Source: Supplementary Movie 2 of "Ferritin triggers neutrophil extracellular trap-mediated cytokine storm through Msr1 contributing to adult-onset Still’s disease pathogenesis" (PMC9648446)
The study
The authors inject mice intraperitoneally with ferritin (an iron storage protein, here from equine spleen) and test what it does to inflammation, the liver and neutrophils, including whether neutrophils release extracellular traps (NETs: extracellular DNA carrying neutrophil proteins).

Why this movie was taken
It is the ferritin-treated half of a pair; Supplementary Movie 1 shows a control mouse. It is intravital confocal imaging of the exposed liver of an anaesthetised mouse (wild type; probably FVB/n) 6 h after ferritin. Labels were given intravenously: PE anti-Ly6G (red, neutrophils; injected 10 min before imaging), Sytox Green (green, extracellular DNA) and Alexa Fluor 647 anti-neutrophil elastase (magenta, a NET marker). Single merged panel, 20x objective. The printed clock runs 00:00 to 30:00 over 91 frames, which fits the stated 20 s interval if read as min:s; the methods say 20 min videos. The clock is not time since ferritin injection. Scale bar 50 µm.

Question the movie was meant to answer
In the liver of a ferritin-treated mouse, where are neutrophils, extracellular DNA and elastase signal, and do they change during imaging?

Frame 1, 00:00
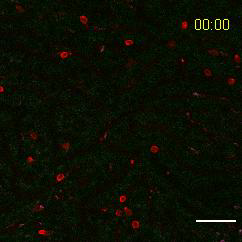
Neutrophils are held individually in the liver's microcirculation six hours after ferritin, and most have intact outlines. About two dozen Ly6G-positive cells, each roughly 10 µm across, lie scattered over a field about 300 µm wide, with one small group. The control liver shows only two or three over the same area, so this liver probably retains many more, although each is one field of one mouse. Several cells have a bright rim and a dim centre, as expected when an antibody that cannot enter living cells binds the surface. Fainter ones probably lie deeper, and one frame cannot show whether any of them crawl.

The hepatocyte plates and the sinusoids between them are unlabelled. Sinusoids are narrow, slow-flowing capillaries where neutrophils normally pause and patrol, and Kupffer cells on their walls clear particles and debris. If neutrophils released NETs, Sytox, which is excluded by intact membranes, should mark the exposed DNA, with elastase on the same strands.

Here Sytox gives only a weak, diffuse background and neither tracer outlines a vessel, so they may not be in the blood of this field yet, and extracellular DNA cannot be ruled out. Small pale specks and short streaks, some touching dim Ly6G signal, also occur in the control liver at its first frame. They are therefore probably autofluorescence or older debris rather than NETs.

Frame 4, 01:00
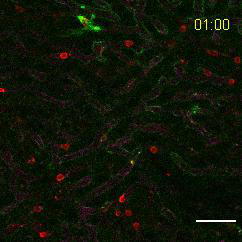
Sytox and the elastase antibody have almost certainly just reached this part of the liver in the blood, exposing DNA that was already there. Between 00:20 and 00:40, faint elastase-antibody signal fills branching sinusoids across the field, with Sytox along many borders. The control recording gains its diffuse antibody signal at the same clock time, which fits injection at the start of imaging better than simultaneous NET release. The early tube-like signal is therefore probably largely antibody in plasma, not yet elastase deposits. The control shows no matching Sytox outlines, so those borders may already mark DNA on the vessel wall, if its dye and display settings were comparable.

In the same step, strong Sytox staining appears around one Ly6G-positive neutrophil and brightens by 01:00. It spreads about 30 µm in irregular arms, well beyond a single cell, suggesting extracellular DNA, possibly a NET, although clear elastase on it is lacking. A small Ly6G fragment also takes up Sytox, and a separate speckled patch appears by 01:00.

Most neutrophils stay in place and exclude Sytox, so their membranes are probably intact.

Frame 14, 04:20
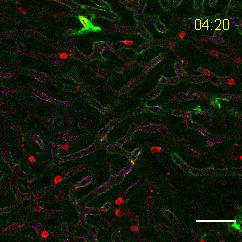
The sinusoid walls are collecting both tracers, while most neutrophils hold their positions. Elastase-antibody signal increases more along vessel borders than in lumens, leaving the tubes partly hollow, so this is binding or capture at the wall more than rising plasma antibody. Sytox strengthens along the same vessels. In infected mouse livers, DNA and elastase lining sinusoid walls together marked anchored NETs (PMC4389265). That is a reasonable guess here too, although this merged movie cannot show that both labels sit on one strand, and endothelium or Kupffer cells could also hold antibody.

The large DNA deposit beside the Ly6G-positive neutrophil fills in and brightens but barely spreads, so dye is probably saturating DNA already exposed. By 01:40 a second patch appears about 25 µm from the earlier speckled one. A deposit at the field's edge starts later and is still growing at 04:20, too slowly for dye arrival alone. In a sinusoid junction, a small body with weak Ly6G also gains Sytox slowly. These could be cells becoming permeable, newly exposed DNA or trapped debris.

Several neutrophils change shape, two going from round to elongated, yet most move less than a cell diameter and exclude Sytox. They look alive and adherent.

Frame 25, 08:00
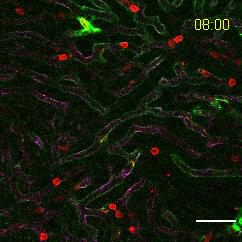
The neutrophils are alive and probing the vessels while some DNA sites keep gaining Sytox. Beside a dim Ly6G fragment, one neutrophil stretches toward it by about 05:40, then rounds up roughly 10 µm from where it started. The fragment already carried Sytox before this approach, and part of it now stands out as a small streak. Because the neutrophil itself excludes the dye, that DNA probably belongs to the fragment or trapped debris and was not released on contact.

Other neutrophils come and go: one shows up near the large DNA deposit at 05:40 and is gone by 06:40, while another arrives nearby by 07:20 and remains. A third fades without taking up Sytox, so it probably left the focal plane.

The large deposit barely changes. The edge deposit roughly doubles in area, before any noticeable shift of the tissue, so more DNA is becoming exposed or a permeable cell is still filling with dye. The weakly Ly6G-positive body in the sinusoid junction also roughly doubles its Sytox above background, without spreading far. It could be a dying or NET-forming neutrophil, or debris collecting DNA from the blood.

The patch farther along becomes more strand-like as its neighbour dims, perhaps pulled by flow. Elastase-antibody signal sharpens into puncta along sinusoid walls but does not clearly coat the large deposit.

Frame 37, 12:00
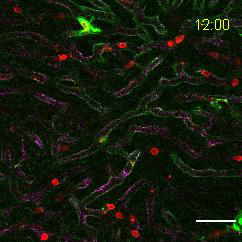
The neutrophils keep trafficking through the sinusoids, while DNA exposure grows slowly at particular sites and no new large deposit forms. The weakly Ly6G-positive body in the sinusoid junction keeps gaining Sytox and its bright area nearly doubles, from about 28 to 55 µm². With the tracers already aboard for ten minutes and the large deposit level, this looks like continuing exposure or capture of DNA, perhaps from a neutrophil losing its membrane barrier, although no strand is seen leaving it. The edge deposit is growing more slowly.

One Ly6G-positive neutrophil leaves the field between 08:40 and 09:00 without taking up Sytox, so it probably detached into flow or crawled out of focus. Another brightens at the field's edge by 10:00, and a third sharpens beside a slowly shifting neutrophil from about 10:40; dim cells lay near both places earlier, so these may be crawling into focus rather than newly recruited. A touching pair shifts and one member elongates, again suggesting live, adherent cells.

The large DNA deposit keeps its arms around its Ly6G-positive core. Small Ly6G specks lie beside the strand-like patch, making a neutrophil origin more plausible, though passing fragments could explain them. One intact-looking neutrophil has pale specks at one end, probably labelled vessel wall or captured debris. Elastase and Sytox both keep strengthening along the sinusoids.

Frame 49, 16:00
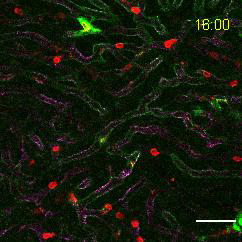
Neutrophils keep redistributing through the sinusoids, and none visibly becomes a new large DNA deposit. From about 13:20 one brightens as it shifts roughly 10 µm, and another gradually sharpens from 14:00 at a sinusoid branch whose wall already carried Sytox. Both fit cells crawling into focus. Two neighbours advance 7–9 µm in the same direction, probably along one vessel. Faster traffic continues too: one neutrophil is seen only at 13:20, and another appears between 15:20 and 15:40, probably carried in by blood. The paired neutrophils press together from 14:00 while excluding Sytox, so this is contact or overlap, not lysis.

The large DNA deposit keeps its place and Ly6G-positive core, and the edge deposit is nearly level. The body in the sinusoid junction still gains Sytox, though its bright area has stopped growing. The strand-like patch's neighbour recovers only slightly and stays below its earlier peak, so some of that DNA may have been lost, cleared or moved out of focus. A very faint, diffuse Sytox glow is also emerging near the field's edge, without Ly6G.

The neutrophil beside the Ly6G fragment keeps moving onto it, and the Sytox spot there persists, so the cell is covering that debris and has not yet removed it. It may be engulfing it, but the movie cannot tell.

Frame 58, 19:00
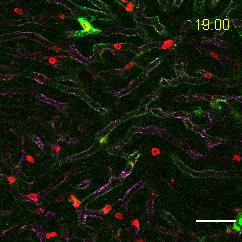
A neutrophil is now travelling inside a sinusoid, the clearest active migration so far. It moves about 30 µm along an elastase-antibody-lined segment, unevenly: roughly 9 µm by 16:40, then about 18 µm in the next 20 s, then it halts at a junction by 17:20. By 18:40 it has spread into a triangle fitted to the branch. The burst is fast for crawling, so flow probably pushed a loosely attached cell until adhesion held it again.

Another neutrophil appears between 18:20 and 18:40 and stays, directly over the faint Sytox glow that was already emerging near the field's edge. It may have stopped there by chance or been held by material at that site. A neutrophil on the other side of the field dims, drifts toward the strand-like DNA, sharpens there at 17:40 and is gone by 18:00, probably moving through the focal plane. Another stretches into a dumbbell, either squeezing along the vessel or overlapping a second cell.

A tiny Sytox speck appears abruptly by 17:20 just behind the trailing end of the paired neutrophils, as the pair shifts. It could be a fragment they uncovered, dropped or snagged, or early leakage; persistence will tell. The large DNA deposit stays anchored, and the junction body continues to gain Sytox slowly.

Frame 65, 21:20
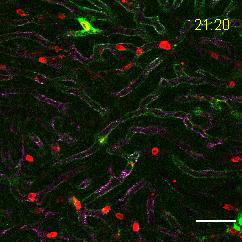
The neutrophils keep moving along the sinusoids without visibly expelling DNA, and another now travels a long way. It creeps a few micrometres by 20:00, lies about 20 µm farther along by 20:40, then slows after roughly 30 µm. That uneven pace again suggests weak adhesion, flow-assisted displacement and re-adhesion. A second moves about 12 µm, averaging close to 5 µm per minute, as expected of crawling.

The neutrophil spread across the sinusoid branch becomes compact again, and the dumbbell becomes one spindle, favouring a deformable single cell over two. The neutrophil that had stopped over the faint Sytox glow leaves between 19:40 and 20:00. A diffuse, rounded Sytox body remains at that spot. Because the glow began before the cell arrived, the neutrophil did not simply turn into it; a resident cell becoming permeable is more likely, and the neutrophil may have paused to touch it. Other neutrophils appear near the paired neutrophils by 21:00 and beside the edge deposit by 21:20.

The tiny Sytox speck stays put as the pair shifts about 3 µm away, favouring a wall-bound fragment over leakage. The large DNA deposit remains anchored, without clear elastase. The junction body's Sytox is now approaching a plateau, so its slow DNA exposure or capture is nearly complete.

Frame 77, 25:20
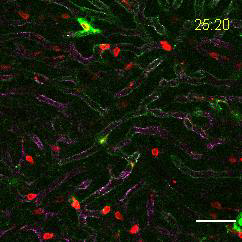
Neutrophils are now sharing the same stretch of sinusoid and overtaking or meeting one another while staying intact. Two Ly6G-positive cells lie about 22 µm apart until 22:00; by 22:40 only one larger, brighter body remains. It creeps along the sinusoid, then resolves into two cells between 24:00 and 24:40. The trailing neutrophil probably caught up, paused in contact and separated as its partner moved on. The leader ends about 20 µm from its start, at a bend. It gains faint Sytox overlap only there, where the wall was already labelled, so this need not mean membrane failure.

Another neutrophil shifts roughly 12 µm by 22:00 and is gone by 22:40, leaving no DNA deposit, so it probably left with flow or slipped out of focus. A small Ly6G-positive cell or fragment appears inside a labelled sinusoid by 25:20.

The large DNA deposit stays anchored, and the tiny Sytox speck persists beside the paired neutrophils, again favouring a wall-bound fragment. Elastase still mainly marks sinusoids.

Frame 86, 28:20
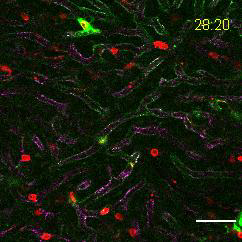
The sinusoids are still exchanging neutrophils quickly, and the departing cells leave no new DNA behind. The leader that had stopped at the sinusoid bend stays until 27:40 and is gone by 28:00, while its former partner remains. The wall it covered keeps its Sytox and elastase-antibody outline, supporting the view that its faint Sytox overlap came from the vessel and not from membrane failure. Two other neutrophils are each caught in place only briefly, one at 26:40 beside a stationary Ly6G fragment and one at 28:00, so they were probably carried by flow or paused for seconds. Another brightens and curves where a dim cell lay at the field's edge, as expected of a cell crawling into focus.

The paired neutrophils stretch and move about 5 µm farther from the tiny Sytox speck, which stays put, again favouring wall-bound material. The neutrophil at the Sytox-lined sinusoid branch backs away by roughly 8 µm and shrinks in the focal plane, while the Sytox beneath it does not move. The dye therefore marks fixed wall material that the cell is sliding off.

The diffuse, rounded Sytox body near the field's edge is brighter than before, still without Ly6G, so DNA there remains accessible and is probably still being stained or exposed. The large DNA deposit stays anchored, without clear elastase.

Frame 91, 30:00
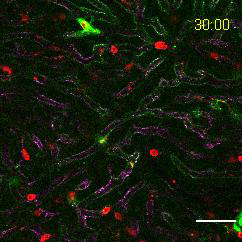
The neutrophils are still alive and crawling as the movie ends, and none visibly bursts into new extracellular DNA. One compact Ly6G-positive cell puts out a tapered end by 29:20 and becomes a spindle by 30:00, with its centre advancing about 5 µm. That gradual change, without Sytox uptake, suggests it is polarising and squeezing along a sinusoid. Another neutrophil dims from 29:00 without gaining Sytox, so it probably sank out of focus.

The neutrophil at the Sytox-lined branch keeps withdrawing and leaves the Sytox in place, so that signal belongs to the wall and not to leakage from the cell. The paired neutrophils and the wall-bound speck hold their positions.

The large DNA deposit keeps its arms and Ly6G-positive core without a clear elastase coat, and the junction body stays bright. Along the sinusoids, by contrast, elastase and Sytox both outline the walls, as expected if thin NET material is anchored there, although this merged movie cannot prove they share strands. The control liver ends with few neutrophils, patchy and weaker elastase-antibody lining, and no comparable Sytox along vessels or in deposits. The ferritin-treated field therefore differs as a NET response would predict, but one field from each of two mice, with unknown display settings, cannot establish the cause.

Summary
Six hours after ferritin, the liver sinusoids hold many intact, Ly6G-positive neutrophils, extracellular DNA at a few fixed sites, and elastase and Sytox signal along the vessel walls. Between 00:20 and 00:40 the tracers arrive in the blood; the control recording shows its antibody step at the same time. DNA revealed at once, including the largest deposit with arms around a Ly6G-positive core, was therefore probably already exposed. That deposit brightens mainly until about 04:20 and stays anchored to 30:00.

Other sites change too slowly for dye arrival alone. An edge deposit grows until about 12:00, a weakly Ly6G-positive body in a sinusoid junction gains Sytox until about 22:00, and a faint rounded body emerges after about 12:00 and is still brighter near the end. Elastase-antibody signal builds along sinusoid walls more than in their lumens, with Sytox along the same vessels, until roughly 16:00 to 20:00.

The neutrophils, by contrast, keep redistributing. They change shape, crawl at about 5 µm per minute on average (19:00–21:20), and sometimes jump nearly 20 µm before halting again (16:40–20:40), probably where flow pushes loosely attached cells. Two meet and separate between 22:00 and 24:40, and others vanish without leaving DNA. No neutrophil is clearly seen expelling DNA.

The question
The movie answers much of this. Neutrophils lie in or beside sinusoids and keep moving. Bright extracellular DNA sits at a few anchored sites, and weaker Sytox lines vessel walls. Elastase signal lines the same walls but does not clearly coat the large deposit. In infected mouse livers, DNA and elastase lining sinusoids together marked anchored NETs, whereas some Sytox-positive Kupffer cells and hepatocytes lacked elastase and histones (PMC4389265). The wall lining here is therefore the better NET candidate, while the bright deposits may be NETs or dead cells. Compression of the merged image prevents proof that the labels share strands.

The control field has only a few neutrophils at any time, weaker elastase-antibody lining and no Sytox along vessels or in deposits. Some antibody lining occurs without ferritin, so that label alone is not specific. The difference supports more neutrophils and extracellular DNA after ferritin, but it is one field each, and equal dye delivery and display settings are not shown.

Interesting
The weakly Ly6G-positive body in a sinusoid junction gains Sytox for about 20 minutes, and its bright area reaches roughly 85 µm². I am confident of the rise but not its cause: slow NET release, a dying neutrophil, or debris capturing DNA. A cytoplasmic neutrophil reporter, a histone label and z-stacks would separate these.

The faint, rounded Sytox body near the field's edge, roughly 10 µm wide, begins before a neutrophil stops on it (18:40–19:40) and keeps brightening after that cell leaves. It may be the nucleus of a dying hepatocyte or Kupffer cell that the neutrophil inspected, or material drifting into focus. Confidence in the visit is high and in its meaning low; hepatocyte and macrophage markers would test it.

The large DNA deposit keeps its shape for almost 30 minutes in a perfused organ. I am confident it persists, but not why: it may be bound to the vessel wall, shielded from flow or protected from nucleases. DNase, a flow tracer, and von Willebrand factor and citrullinated-histone staining could test anchoring and NET identity.

